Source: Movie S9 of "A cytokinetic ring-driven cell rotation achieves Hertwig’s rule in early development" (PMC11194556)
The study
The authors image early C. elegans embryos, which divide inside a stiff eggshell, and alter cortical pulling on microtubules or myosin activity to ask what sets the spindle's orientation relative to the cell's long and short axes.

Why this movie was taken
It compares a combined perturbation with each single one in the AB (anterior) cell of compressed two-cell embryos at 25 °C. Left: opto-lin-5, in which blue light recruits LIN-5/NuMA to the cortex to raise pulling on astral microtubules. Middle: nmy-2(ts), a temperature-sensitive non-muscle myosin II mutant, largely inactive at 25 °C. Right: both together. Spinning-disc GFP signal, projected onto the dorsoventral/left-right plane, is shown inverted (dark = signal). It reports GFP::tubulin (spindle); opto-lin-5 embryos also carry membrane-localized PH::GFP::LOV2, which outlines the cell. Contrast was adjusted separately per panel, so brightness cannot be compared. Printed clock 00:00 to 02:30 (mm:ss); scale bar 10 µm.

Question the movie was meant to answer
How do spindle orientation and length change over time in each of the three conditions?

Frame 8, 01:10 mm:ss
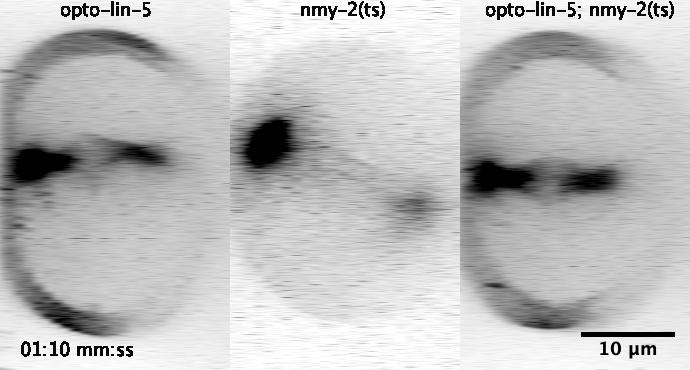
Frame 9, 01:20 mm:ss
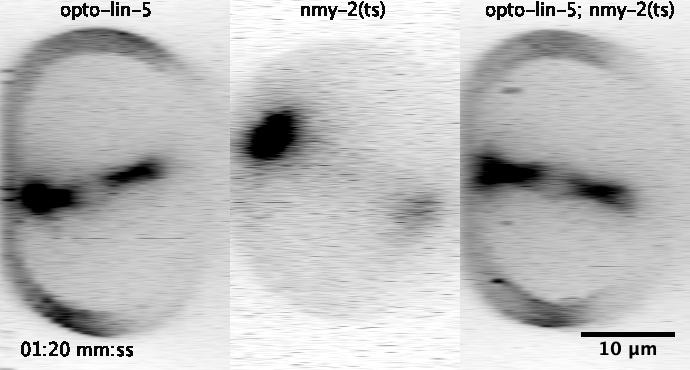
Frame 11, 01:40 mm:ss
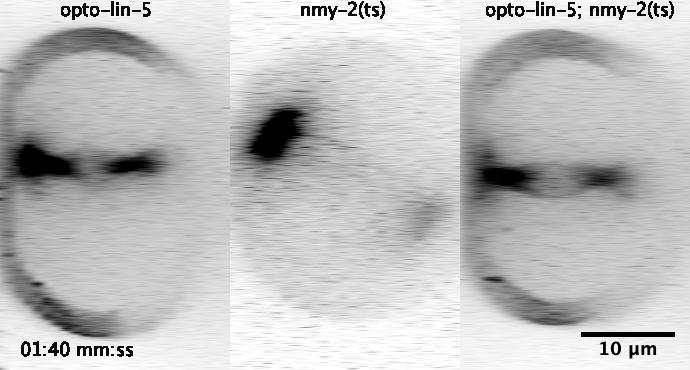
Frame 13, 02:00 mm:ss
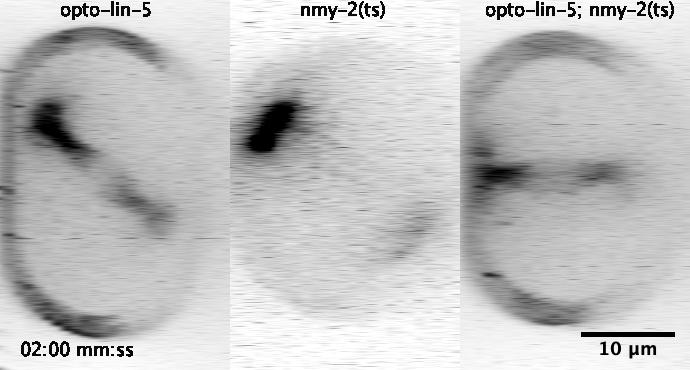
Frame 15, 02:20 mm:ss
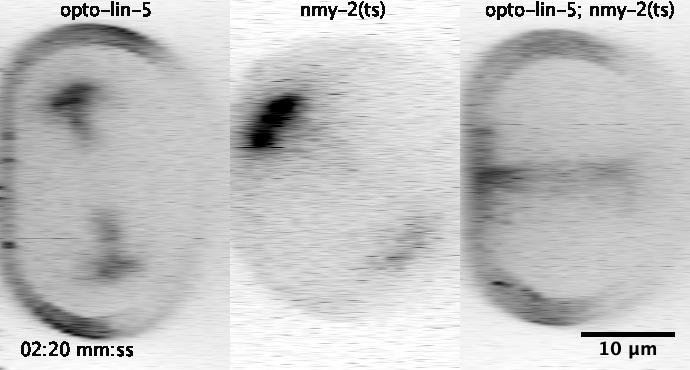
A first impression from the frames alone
The double's spindle opens its centre and disassembles on a schedule close to opto-lin-5, but without clear elongation or a turn. Seen: in both opto-lin-5 embryos the half-spindles become dense and separated by a clearer gap at about 01:10-01:40, and both lose tubulin signal from about 02:00. Opto-lin-5 reaches about 19 µm near the long axis; the double stays near the short axis and fades in place. Inference: similar apparent timing argues against simple mitotic delay. Reduced myosin plus excess pulling seems to block force from becoming elongation and turning before the microtubules disappear. Symmetric capture at the two nearby surfaces, or a cortex too soft to pull against, could do this. Nmy-2(ts) alone turns, so the block is a combined effect in this embryo.

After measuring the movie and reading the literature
Pulling without myosin: spindle neither lengthens nor turns
In the one filmed cell with raised pulling and disabled myosin, the spindle fades on about the same schedule as in the one with raised pulling alone but stays across the narrow width without lengthening or turning, as the authors already report for eleven embryos.

What could not be tested comes first. There is no chromosome label, no forced rotation and no light-off test, so the cause of the failure to lengthen is not shown here. Two measurements also speak against a strict lack of room. The double was longer before anaphase (outer extent about 18 µm at 0-10 s, 15.7 µm at 70 s), and the nmy-2(ts) embryo widened from 12.8 to 15.9 µm while still within 16° of the short axis.

What is seen: in the one double embryo filmed, the spindle stays within 11° of the short axis from 70 s, with half-spindle separation of 9.0-10.9 µm. The one opto-lin-5 embryo beside it keeps near the short axis until 100 s, then turns to about 70° by 130 s and separates to about 18 µm. Half the tubulin signal is lost at 119 s and 126 s, while membrane signal in the same channel stays at 0.76-0.81. The fading schedule is therefore similar, starting near 80-110 s rather than 02:00, with clipping making the times approximate. The clearer central gap is only partly borne out: it opens modestly in the double (1.2 to 3.4 µm) but narrows in opto-lin-5 before the turn.

The interpretation is partly right. A simple delay is unlikely, though similar clocks are weak evidence because the authors anchor analysis to AB skew. That myosin loss itself blocks elongation is not needed: 2 of 2 filmed opto-lin-5 embryos, with normal myosin, also fail to lengthen until they turn; in Movie S6 separation stays at 9.5-11.1 µm from 72 to 160 s. What the double lacks is the turn. Limited space is my best explanation for the length, at about 60%; a force balance under strong pulling is the main rival, at about 20%. A soft cortex is less likely: weakened zygotes move their spindles normally and nmy-2(ts) alone elongates in 2 of 2 filmed embryos.

The paper already reports the result. Eleven doubles begin at 85° and end at 88° from the long axis, with a shorter spindle 'probably due to a lack of space', citing this panel. Fig. 2G, H plot it, although one of eleven rotated by about 32°. Fig. S4A, B give the 25 °C controls. Fig. S4C shows stills visually matching frames 8-14 and states normal anaphase A; my own half-spindle lengths do not independently confirm that. Fig. 4B explains short-axis retention. What remains is a rough fading comparison in single embryos and a caution about lack of space. This is a real observation, already published with its explanation.

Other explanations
1. Force balance under strong pulling, not lack of room: poles held by symmetric capture, or spindle compliance, so length stays below what the cell would allow (about 20%). For: the two against-measurements above; in Fig. 4B pulling gives short-axis alignment. Against: published pole lengths are similar to short-axis nmy-2(ts). Not directly tested.
2. Cortex too soft to pull against (about 10%). For: weakened cortex gives membrane invaginations (PMC2924899). Against: that paper reports normal spindle movement in partial nmy-2(RNAi); nmy-2(ts) alone elongates, 1 of 1 panel in S9 and 1 of 1 in S8; opto-lin-5 with normal myosin fails to elongate before turning, 2 of 2. Softness only in the combination is not excluded.
3. Failed or delayed anaphase (about 5%). For: no DNA label; my gap measure shows only a modest opening in the double. Against: fading on a similar schedule; Fig. S4C scores normal anaphase A from kinetochore microtubule shortening. My distal half-spindle length did not show shortening (6.1 µm at 70 s, 5.5-6.1 at 100-120 s), so I do not independently confirm it.
4. Bleaching, focus or contrast (fading only, about 5%). Against: membrane stays at 0.76-0.81 while tubulin falls to 0.20.

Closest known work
Nearest: PMC11194556, the source (opened by passages and figures): same experiment, very probably the same embryo, same result and explanation. Left as new: only a rough tubulin-loss time course in one embryo per condition, and the measurements that question strict lack of space.
PMC2924899 (opened by passages): weakened NMY-2 cortex in one-cell embryos, invaginations, normal spindle movement; no raised LIN-5, different cell.
PMC12621997 (opened by passages): anaphase A in zygotes, restrained by spindle tension and separable from elongation; different perturbations.
PMC13448692 (opened by passages): elongation scales with cell size, chromosome segregation largely invariant; uncompressed embryos.
PMC6214656 (abstract only): the LIN-5 optogenetic tool.

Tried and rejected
Low-threshold extent did not resolve half-spindles; replaced by axis profiles and centroids. A check crashed. S6 tracking in a check locked on to membrane and was discarded; a check agrees with the frames up to about 176 s, after which the spindle leaves the region. Opto-lin-5 outer extents in a check after 100 s are invalid because they were taken along horizontal rows; the same applies to steep nmy-2(ts) and S8 angles. S8 separations above about 20 µm were not used. The distal cell edge is too dim to measure cell width, so the space claim could not be tested directly. My earlier statement that the half-spindles measurably shorten is withdrawn: distal half length shows no clear shortening.

